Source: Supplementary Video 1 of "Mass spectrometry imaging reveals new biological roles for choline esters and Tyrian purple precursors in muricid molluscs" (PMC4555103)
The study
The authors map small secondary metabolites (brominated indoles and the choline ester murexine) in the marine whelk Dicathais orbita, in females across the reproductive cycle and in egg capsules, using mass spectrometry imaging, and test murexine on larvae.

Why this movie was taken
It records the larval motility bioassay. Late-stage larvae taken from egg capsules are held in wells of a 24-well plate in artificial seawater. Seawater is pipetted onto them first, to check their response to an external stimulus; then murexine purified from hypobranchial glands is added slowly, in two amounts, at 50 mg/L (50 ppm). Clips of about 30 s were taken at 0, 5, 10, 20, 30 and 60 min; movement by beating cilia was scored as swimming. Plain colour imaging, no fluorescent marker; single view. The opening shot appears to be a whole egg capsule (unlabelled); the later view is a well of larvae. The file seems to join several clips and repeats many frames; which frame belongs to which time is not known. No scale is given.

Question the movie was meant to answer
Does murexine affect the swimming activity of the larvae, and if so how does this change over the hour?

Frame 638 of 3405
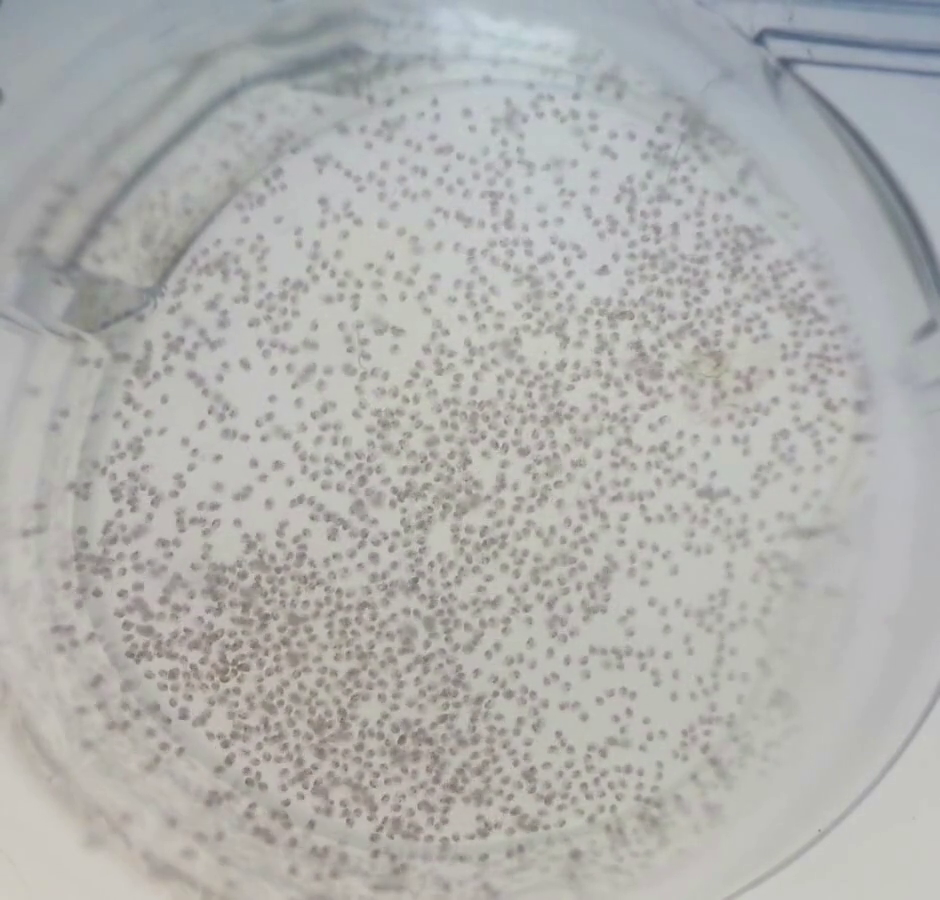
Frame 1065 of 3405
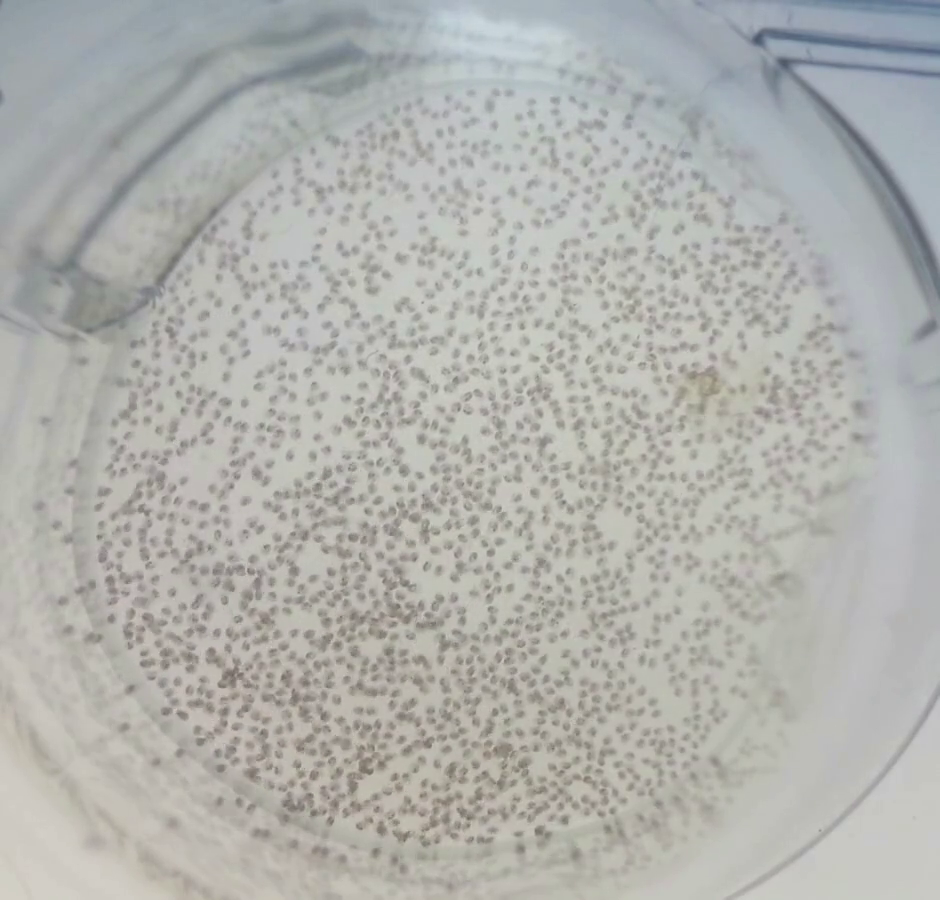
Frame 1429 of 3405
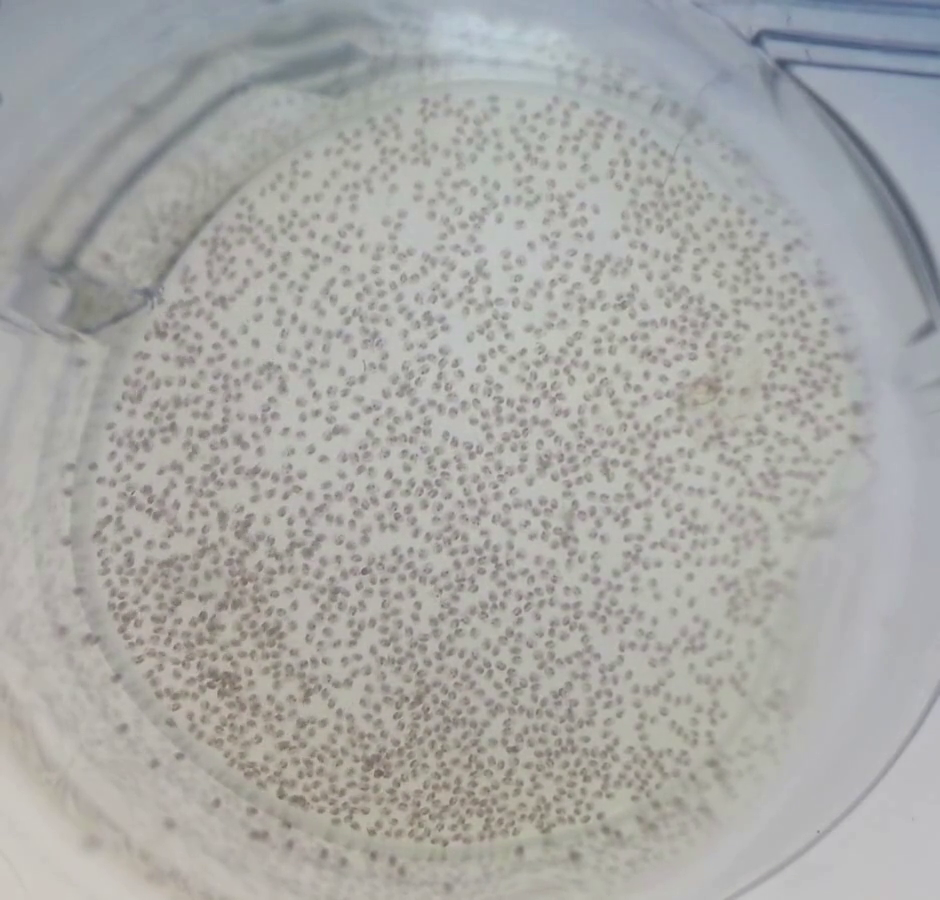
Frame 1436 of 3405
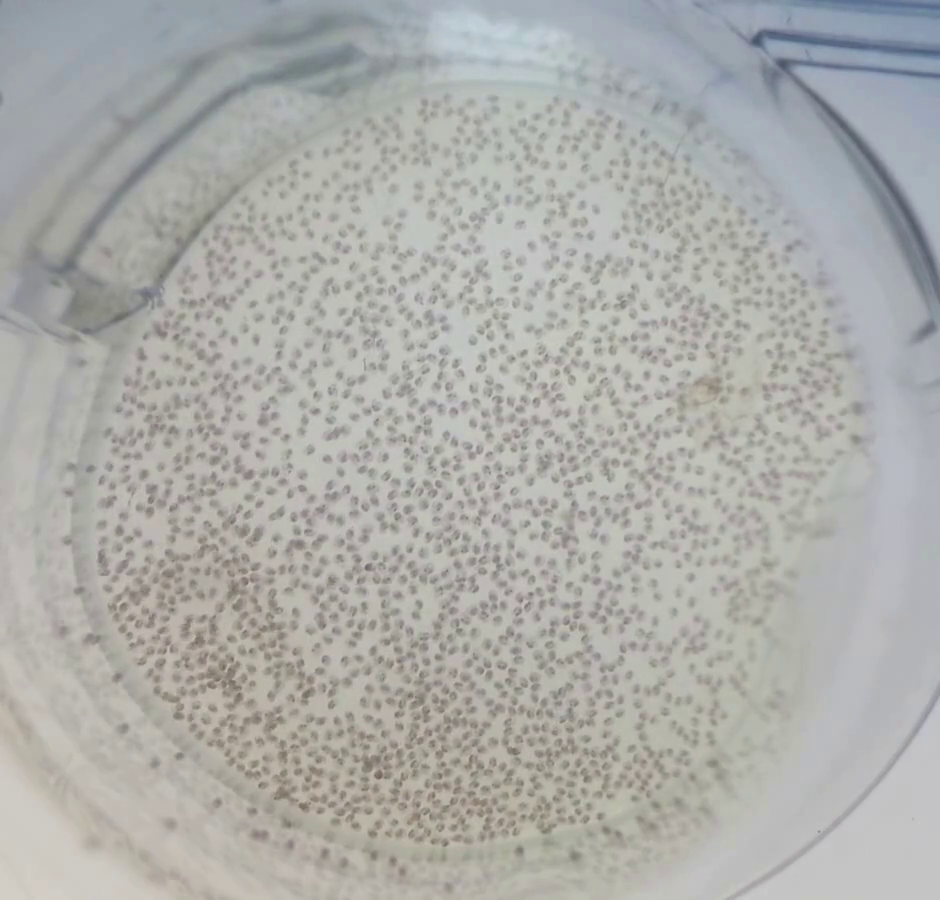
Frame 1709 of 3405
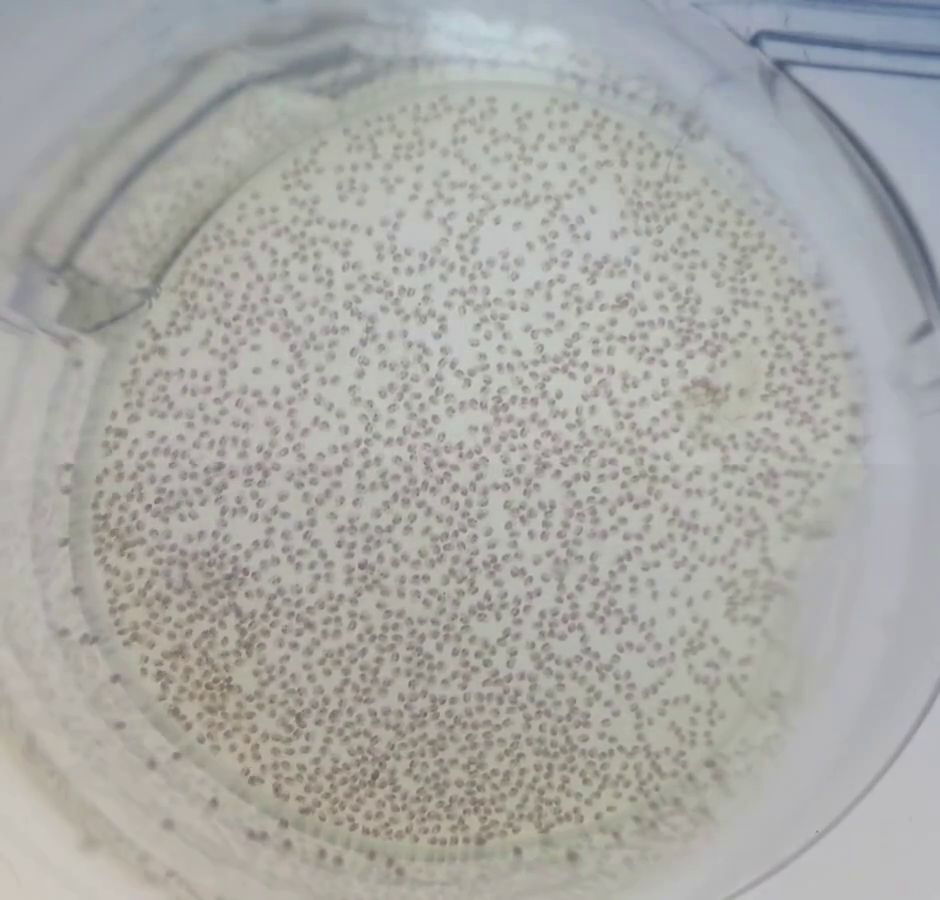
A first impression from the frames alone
Swimming is almost abolished after the second addition and largely returns within the hour. Untreated larvae keep swimming through the first pipetting: about 15-20% hold position over six frames. After the second, tinted addition stillness rises to about 98% by the end of the opening clip. It is about 94-95% at 5 and 10 min, 81% at 30 min and 39% at 60 min. The same population moves again in the same well, so most quiet larvae were not dead. Murexine is a choline ester with neuromuscular activity, so a reversible relaxant or paralytic action is the simplest reading. The identity of the second addition is inferred.

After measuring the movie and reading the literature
Whelk larvae stop, then mostly swim again
In one filmed well, swimming whelk larvae ignore a first pipetting, are almost all stopped by a second, yellowish addition in a wave crossing from right to left, and about 63% are moving again in the clip labelled 60 minutes; the paper already reports and plots the stop and recovery.

The causal part cannot be tested here: there is one movie, apparently one well, and I found no vehicle or seawater-only hour in the paper. What the larvae do is clear. After the first pipetting 934 of 1052 larvae of the whelk Dicathais orbita are scored moving. After the second, 98-100% are still by the end of the same shot. Movers number 98 of 1655 at 5 min, 27 of 1456 at 10 min, 318 of 1674 at 30 min and 966 of 1526 at 60 min. This agrees with the first reader to within a few points, apart from somewhat more swimming before dosing and at 60 min.

The fall is not a splice: all 296 consecutive pairs in the shot keep larvae in place without a break. Playback speed would have to differ about fivefold between 30 and 60 min to fake the return. The well looks the same through 30 min; for 60 min that is likely, not proven.

The stop has two parts. About half the larvae halt at once, some resume, and then stillness climbs steadily. The first part may be a startle from a harder jet. The second travels: the right strips reach a lasting 75% stillness near frames 1100-1200 and the left edge only at 1819-1963, in both halves of the well and at matched crowding. Larvae stop in place, for counts on the right hold while movers there vanish. The first jet produced no such pattern. The second had pushed a yellow plume to the lower right, so a spreading solute is the natural reading; but tint did not track stillness, so that remains inference. At 30 min most larvae are slow rather than stopped: 80% hold position over six frames, 24% over sixty.

The paper already reports the main result. The text calls murexine a temporary tranquiliser and Figure 6a plots the fall and return for n = 12. Methods put seawater first and murexine second, supporting the first reader's guess about the addition. The figure's recovery at 30 min is faster than my strict measure, but closer if any movement counts. Its percent axis runs to 800.

Murexine as the agent is probable, not shown. Methods say 'semi-purified', and the supplement's NMR found tyrindoxyl sulfate and choline with murexine in the extract. A muscular cause is also untested, since these larvae swim by cilia. I score it low: the finding is the paper's own, and only the one-well front is additional.

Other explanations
1. Startle or settling after a harder jet and bubble. FOR: prompt stop to about 50%, partly relaxing by 859; higher on the right at 571. AGAINST: first jet gave no stillness (a gentler jet, so an imperfect control); the late rise to 99% and the front; quiet at 10 min (27 of 1456 moving). Probably explains the early part; about 7% as the whole cause.
2. Co-extracted compounds, residual solvent, pH or salinity. FOR: 'semi-purified', tinted, tyrindoxyl sulfate and choline found with murexine in the extract analysed by NMR, no vehicle control found. AGAINST: nothing in the movie; purified further before the assay. About 25%.
3. Playback speed. AGAINST: the decline is one shot; to make the 60 min figure (0.37 at 6 frames) out of 30 min behaviour (0.37 at 30 frames) needs about 5-fold, and out of the end of the opening clip (0.72 still at 150 frames) more than 25-fold. About 3% as the cause of the return; smaller differences not excluded.
4. Different wells. Bubble and debris persist to 30 min and bristles at the bubble corner match between opening and 10 min. AGAINST same well at 60 min: other optics, changed bubble, debris not at its old place; larval count (about 1500) and plate geometry agree. Likely the same well, not proven.
5. Swimmers migrating left. AGAINST: right-strip counts constant while movers vanish.
6. Crowding or focus making one side look still. AGAINST: flat baseline (403), flat at 30 min, same gradient at matched neighbour distance. Partly FOR: the right is somewhat stiller at 60 min (0.50 against 0.32).

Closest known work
PMC4555103 (source, opened): same assay and same result, plotted for n = 12. Left as new: the right-to-left arrest front and slow movement at 30 min, one well only.
PMC3705410 (review of D. orbita, opened at passages): murexine blocks neuromuscular transmission with nicotinic action and paralyses skeletal muscle; same agent, no larval test in the passages found.
PMC6273837 (opened at passages): muscle-relaxing choline esters and extraction chemistry; no larval assay in the passages found.
PMC4962025 (opened by word search; no match for larva, tranquil or egg capsule).
PMC3826136 (not opened, abstract): brominated indoles active on cancer cells; lead for rival 2.
PMC5826266 (not opened, abstract): reversible anaesthesia of cephalopods with magnesium chloride or ethanol; same kind of effect, other agents and animals.
PMC5531833 (not opened, abstract): cholinergic ciliomotor neurons in an annelid larva; lead for a ciliary route.
The squid egg-fluid tranquiliser is known to me only through the source paper's text.

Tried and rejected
Raw frame differencing: same U-shape but confounded by focus and exposure. Tint as a dose map: failed, rho -0.11 to 0.33, and white balance drifts. Bulk flow: neighbouring movers' direction agreement was mostly within 0.2 of zero; exceptions (0.35 and 0.52 at 2707 with few movers; 0.83 at 349 during a 20 px camera shift) are from camera movement or small numbers. This is weak evidence, since fast larvae can be mismatched. Long-gap stillness at 10 min is erratic (0.46, 0.33, 0.46), from camera jitter, and unused. Mover speeds were not compared, as larvae outrun the search window. Migration, crowding and splice tests came out against those readings. The first report contained a wrong paper id, now removed. Searches for other larval murexine assays found only the source paper.

